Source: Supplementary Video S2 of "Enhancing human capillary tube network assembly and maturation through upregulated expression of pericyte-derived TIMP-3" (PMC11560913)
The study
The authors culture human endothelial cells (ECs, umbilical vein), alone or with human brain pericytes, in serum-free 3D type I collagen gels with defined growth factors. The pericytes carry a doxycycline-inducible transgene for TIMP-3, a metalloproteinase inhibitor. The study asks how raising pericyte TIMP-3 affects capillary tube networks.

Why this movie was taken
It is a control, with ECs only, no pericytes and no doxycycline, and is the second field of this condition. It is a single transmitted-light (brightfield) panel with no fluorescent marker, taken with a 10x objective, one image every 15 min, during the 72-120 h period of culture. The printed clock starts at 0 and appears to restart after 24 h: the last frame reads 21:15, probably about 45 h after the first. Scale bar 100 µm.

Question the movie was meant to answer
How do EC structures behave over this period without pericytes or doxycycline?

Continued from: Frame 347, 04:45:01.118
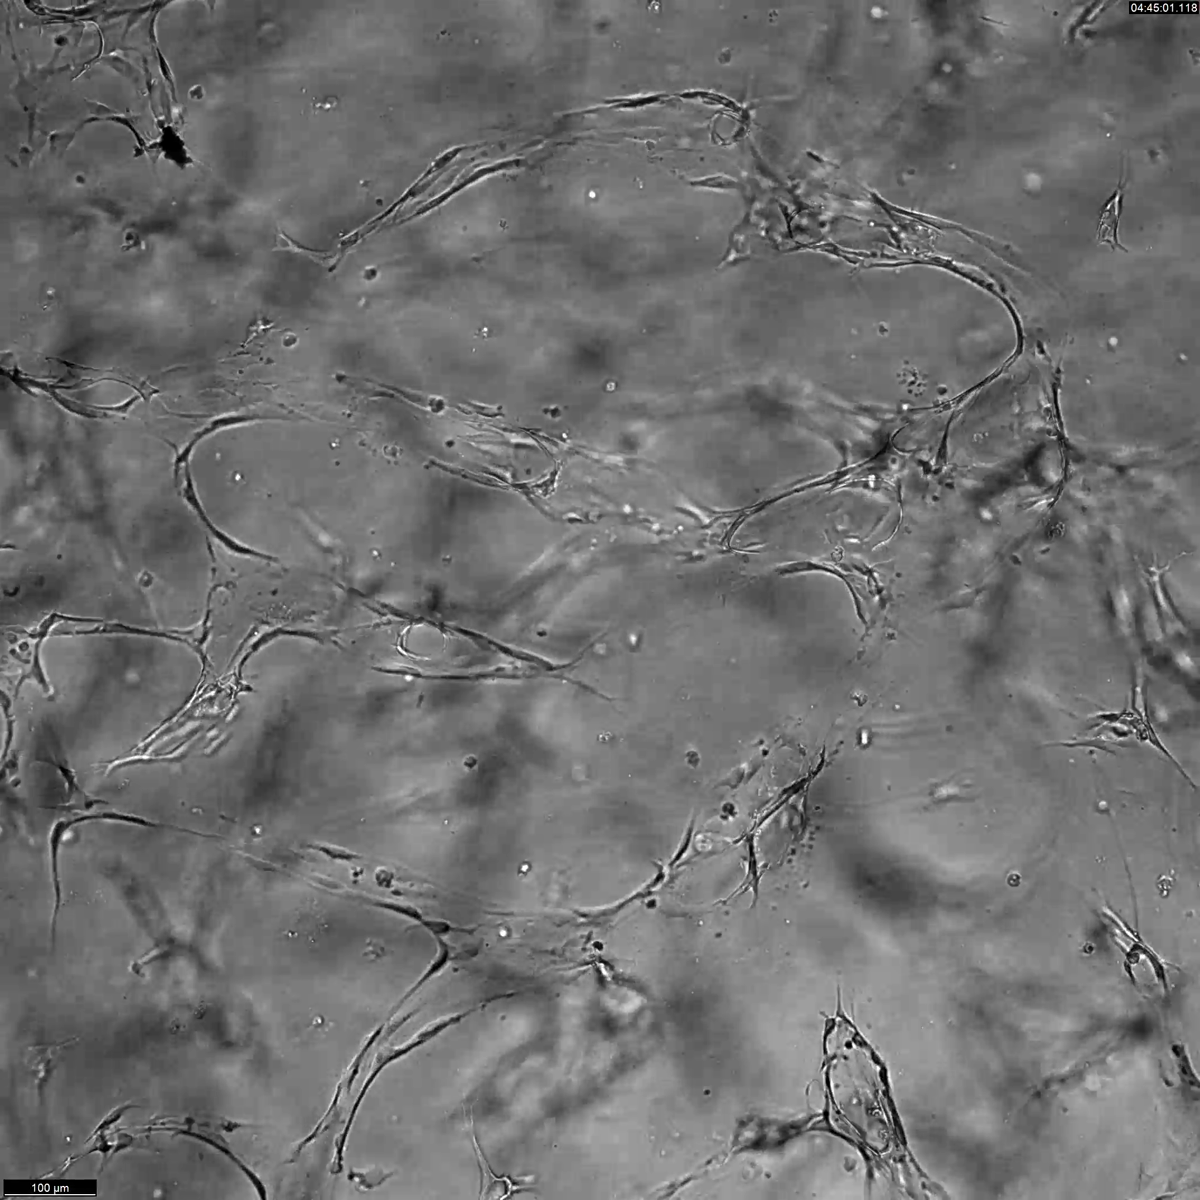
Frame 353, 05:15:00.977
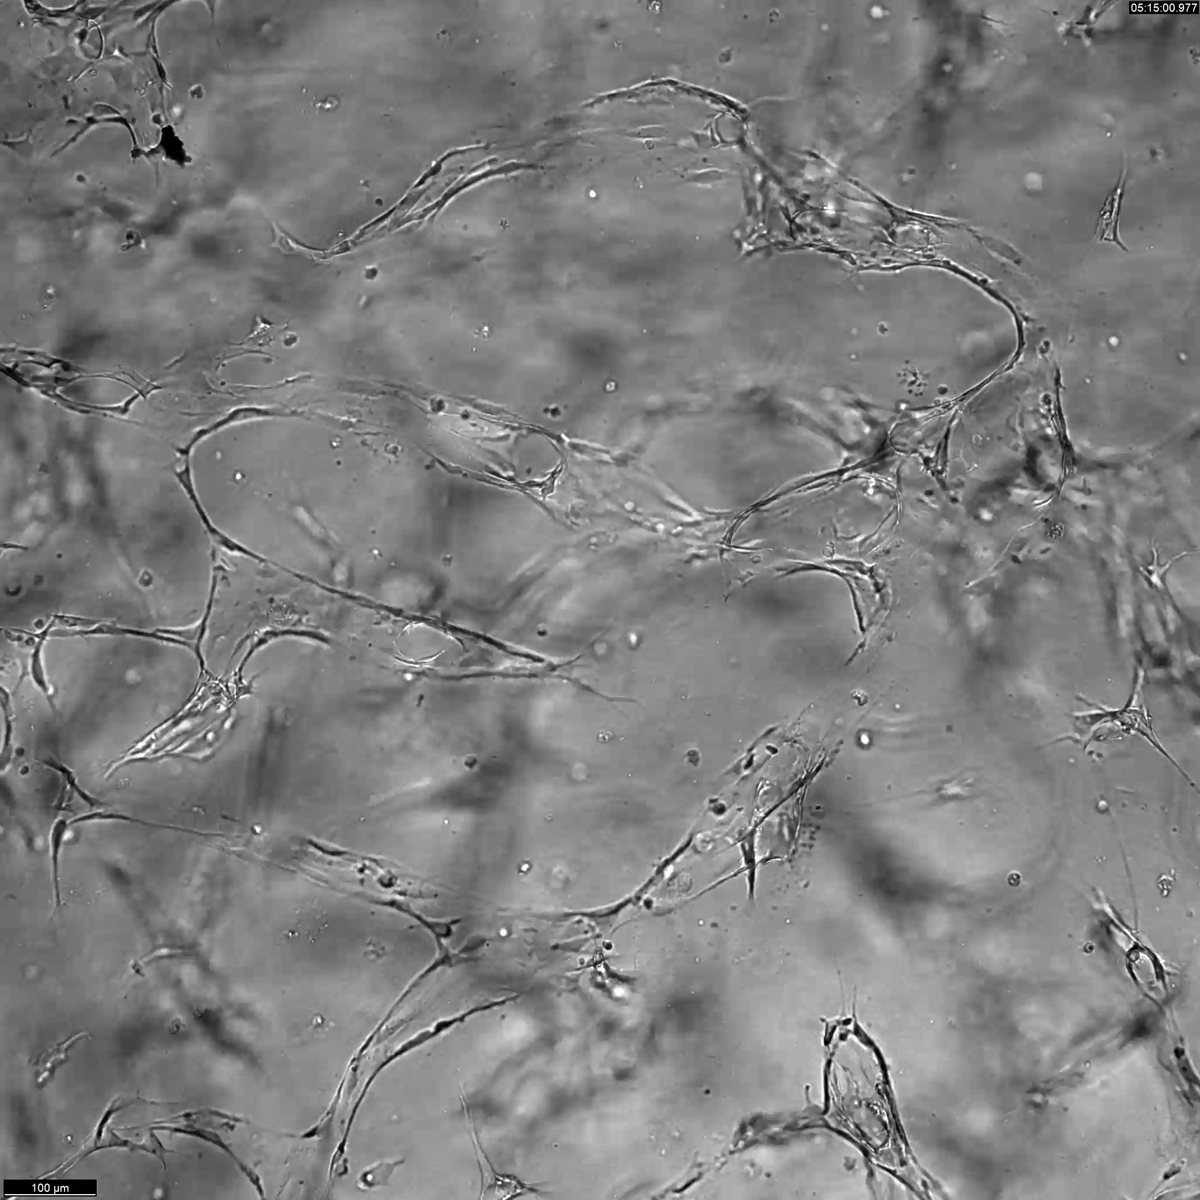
The endothelial cells are now joining neighbouring walls into longer, smoother outlines. In the segment to the right of the Y-shaped junction, an outward-pointing spur on the left wall aligns with the cells beyond it within about 15 minutes. The opposite, sagging wall pulls straight, and the segment becomes a two-walled channel roughly 50 µm across. A small downward spike persists. This speed fits cells linking up and actomyosin tightening the walls around existing space. It is probably too fast for new MT1-MMP tunnelling, and a sealed lumen remains unproven.

The new arc keeps its link to the left node, which looks thicker, and now appears continuous with the middle tube's upper wall. A focus shift coincides with that second join, so the gap may have been smaller than it looked. The arch at the bottom also seems to reach the downward tube.

The middle tube's fine process advances about 20 µm, and the lower-right tube's rounded cap persists with spikes still probing ahead.

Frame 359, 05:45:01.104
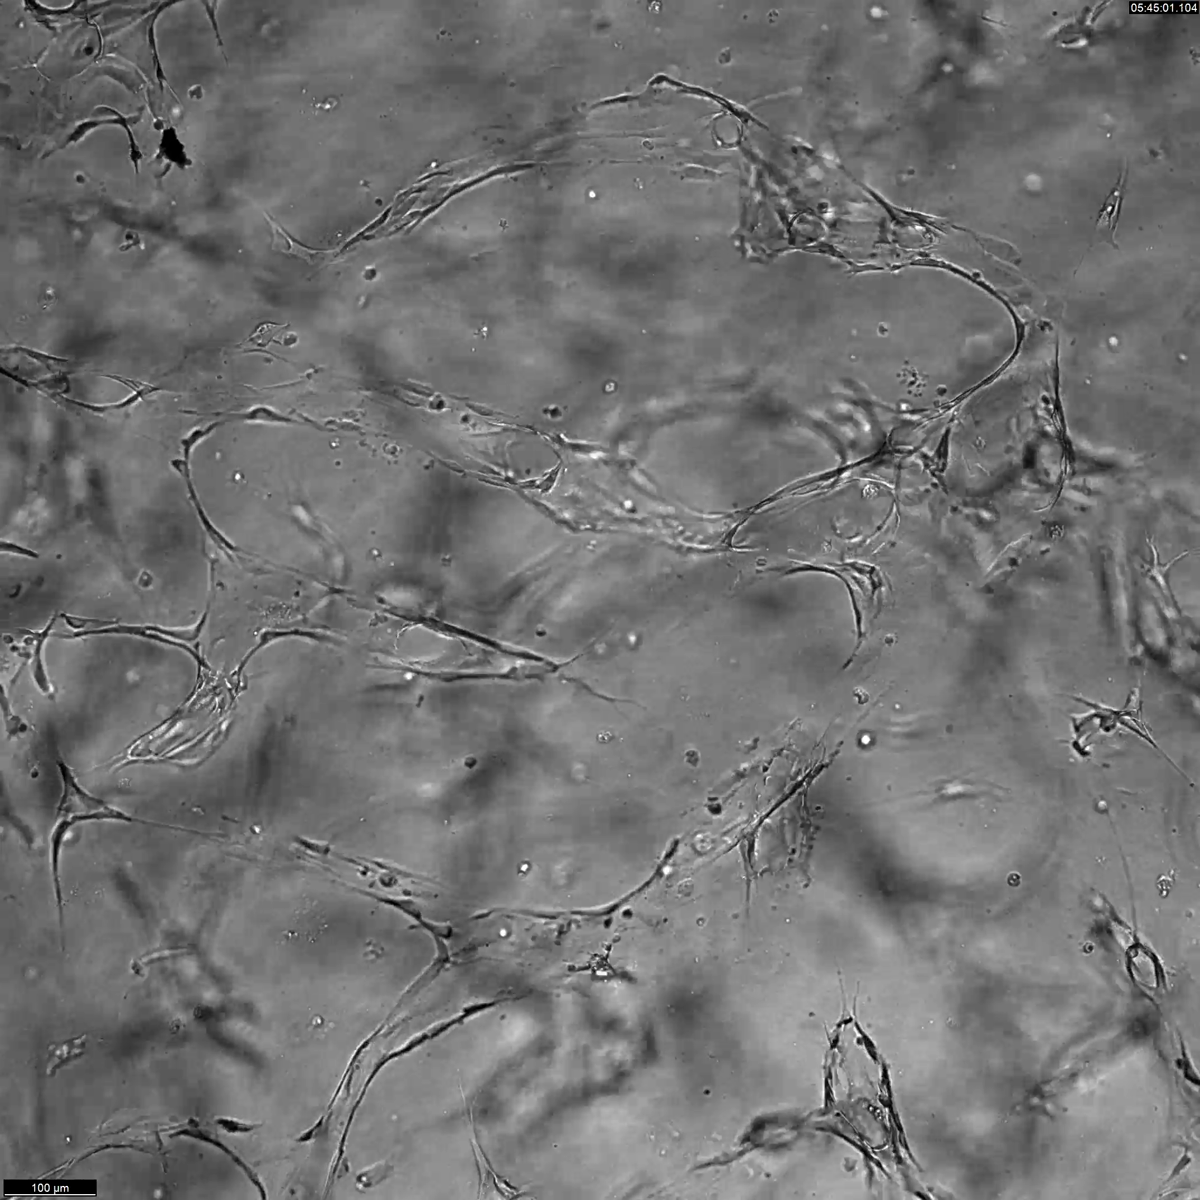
The endothelial cells keep redistributing tension, and several of the joins made half an hour ago prove short-lived. To the right of the Y-shaped junction, the channel's lower wall fades by 05:45, so the two-walled outline I described does not last. The opposite wall instead thickens and extends toward the junction as a smooth band. Cells are probably gathering along the better-anchored side, although a wall leaving focus could contribute.

The left node's links also weaken. Its connections to the arch below and to the middle tube thin from thick strands to threads, while a new thread appears to bridge the lower-left arch to the middle tube's upper wall by 05:30 and persists faintly. The bottom arch pulls away from the downward tube, leaving a gap of roughly 40 µm.

The lower-right tube's rounded cap narrows to a point beneath its remaining spikes, consistent with actomyosin drawing the walls together. Early closure here therefore need not give a stable lumen.

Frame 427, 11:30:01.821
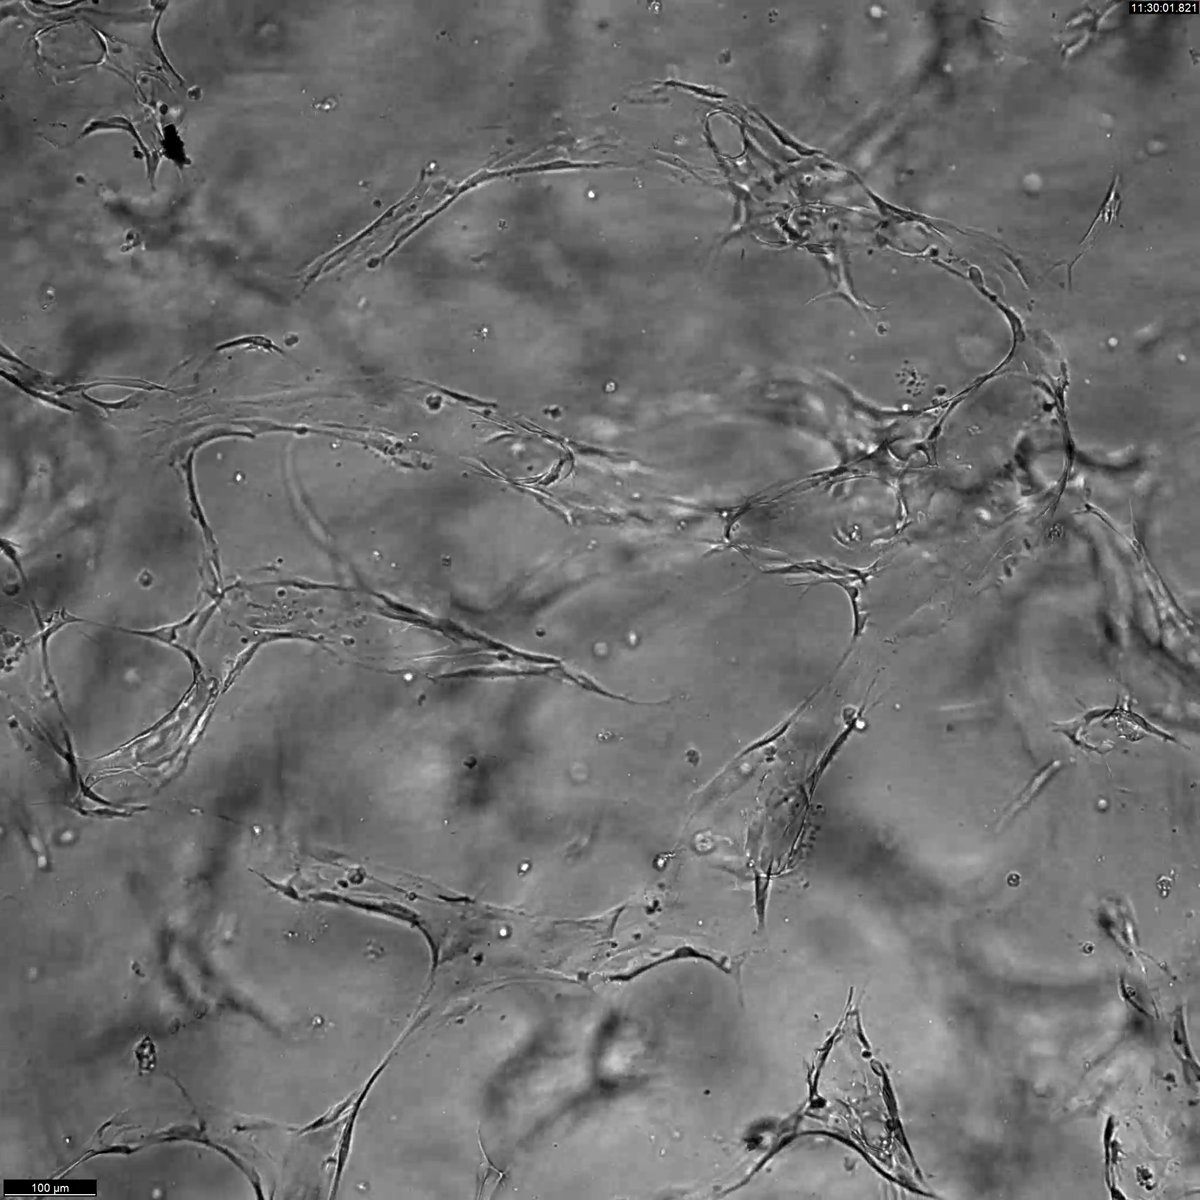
The endothelial cells narrow one tube while widening, closing and rebuilding others. Below the Y-shaped junction, the downward tube's two walls, about 35 µm apart at 05:45, draw together from around 07:45 and form a single strand by about 09:30. Such gradual zipping suggests lumen collapse under actomyosin tension with no pericytes to stabilise the wall, though the tube could have been an open gap. To the junction's right, the lower wall extends into a long curve facing a broad, clear area, but its upper wall now fragments.

The broken diagonal route starts to regrow. From about 10:15 cells at its base send a thick strand and a thin inner wall upward, and by 11:15 threads nearly reach the hook below the central ring. In similar cultures, tunnels already cut by MT1-MMP let endothelial cells migrate without further MT1-MMP activity [PMC9441561], so these cells may be reusing the old path.

The left node gains: the left arch's arm thickens onto it, and the middle tube's upper wall reaches it by about 08:30, giving a segment roughly 50 µm wide, a plausible but unproven lumen. A neighbouring loop closes at the spiky cell as that cell's thread toward the Y-junction fades. The right-hand cluster sends out a forked sprout from about 09:30, while the roof parts from the upper arch's left limb.

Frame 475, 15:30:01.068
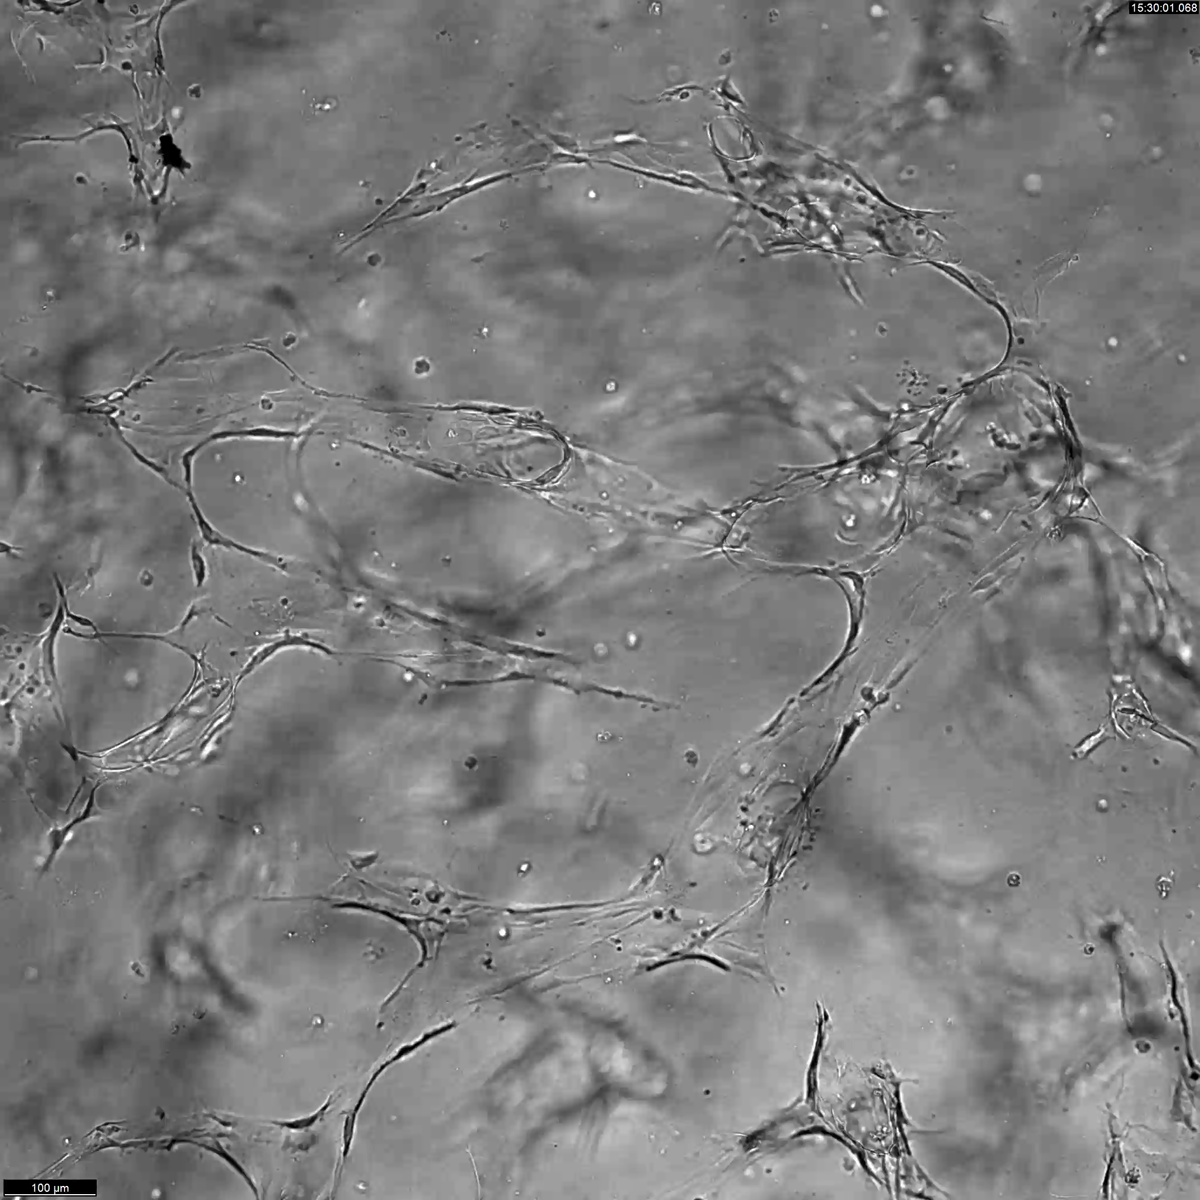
The endothelial cells rebuild the diagonal route and swap attachments around the left node. Between the hook below the central ring and the old tube's base, the hook lengthens downward while the outer strand thickens and extends upward, so by about 15:00 two separated walls again run along nearly the former path. The inner wall is still incomplete lower down. The thread below the base thickens into a smooth curve joining the sheet, confirming that link. Reuse of an existing tunnel would explain regrowth so close to the old line, though matrix is not visible here.

The upper-left strand reaches the left arch's corner by about 13:30 and stays joined. The arch's arm, briefly parted from the node near 12:00, rejoins, is pulled straight by 14:45, then breaks away within 45 minutes. The arch now bends into the middle tube's upper wall, so the node-to-tube segment I described did not last. Actomyosin tension, redirected by the new upper anchor, could explain the switch, though that wall is also leaving focus.

The upper arch's left limb regains the right-hand cluster. Losses continue: the downward strand leaves the Y-junction and turns toward the lower wall at its right, while the lower-right tube's apex opens by roughly 70 µm.

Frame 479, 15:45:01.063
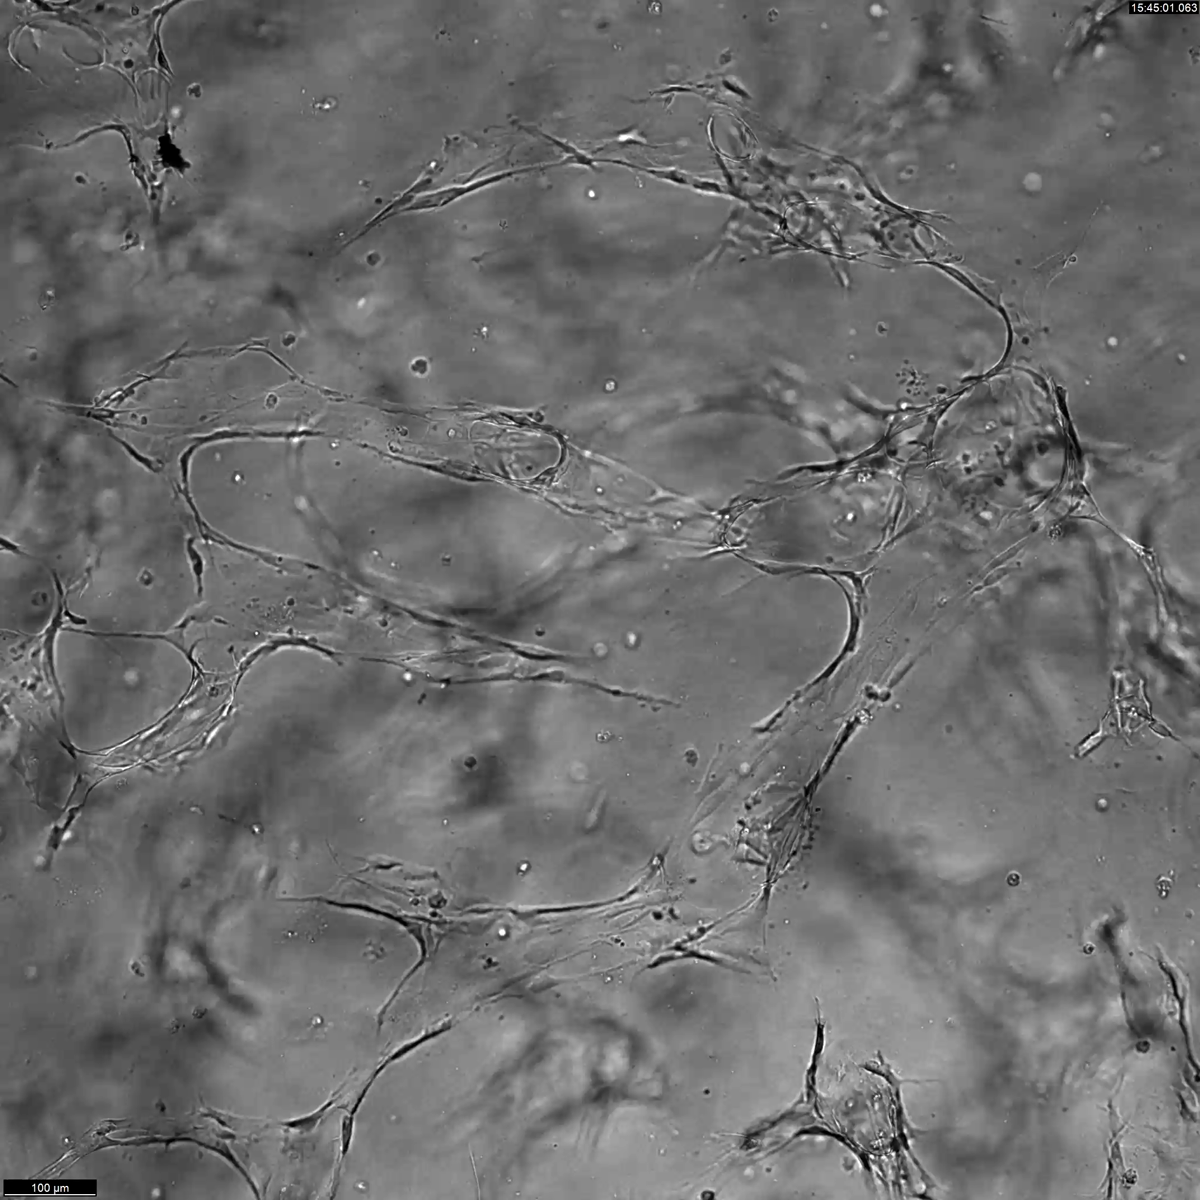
The endothelial cells release one anchor and gain connections below it, all within 15 minutes. The upper-left strand parts from the left arch's corner, so the attachment I said had lasted since 13:30 is lost. The freed corner rounds into a smooth curve, as expected if actomyosin tension had held it angular. The arch's arm straightens and extends about 25 µm toward the left node, so its apparent bend into the middle tube may have been overlap in depth. Meanwhile, the arch's lower limb looks continuous with the middle tube's upper wall, though focus may contribute.

Further down, the redirected downward strand now runs into the lower wall right of the Y-junction, and the bottom arch's tip reaches it. The smooth crescent nearby becomes straighter and spiky. Cells probably made these contacts by protruding and contracting through existing space, since new matrix digestion should be slower.

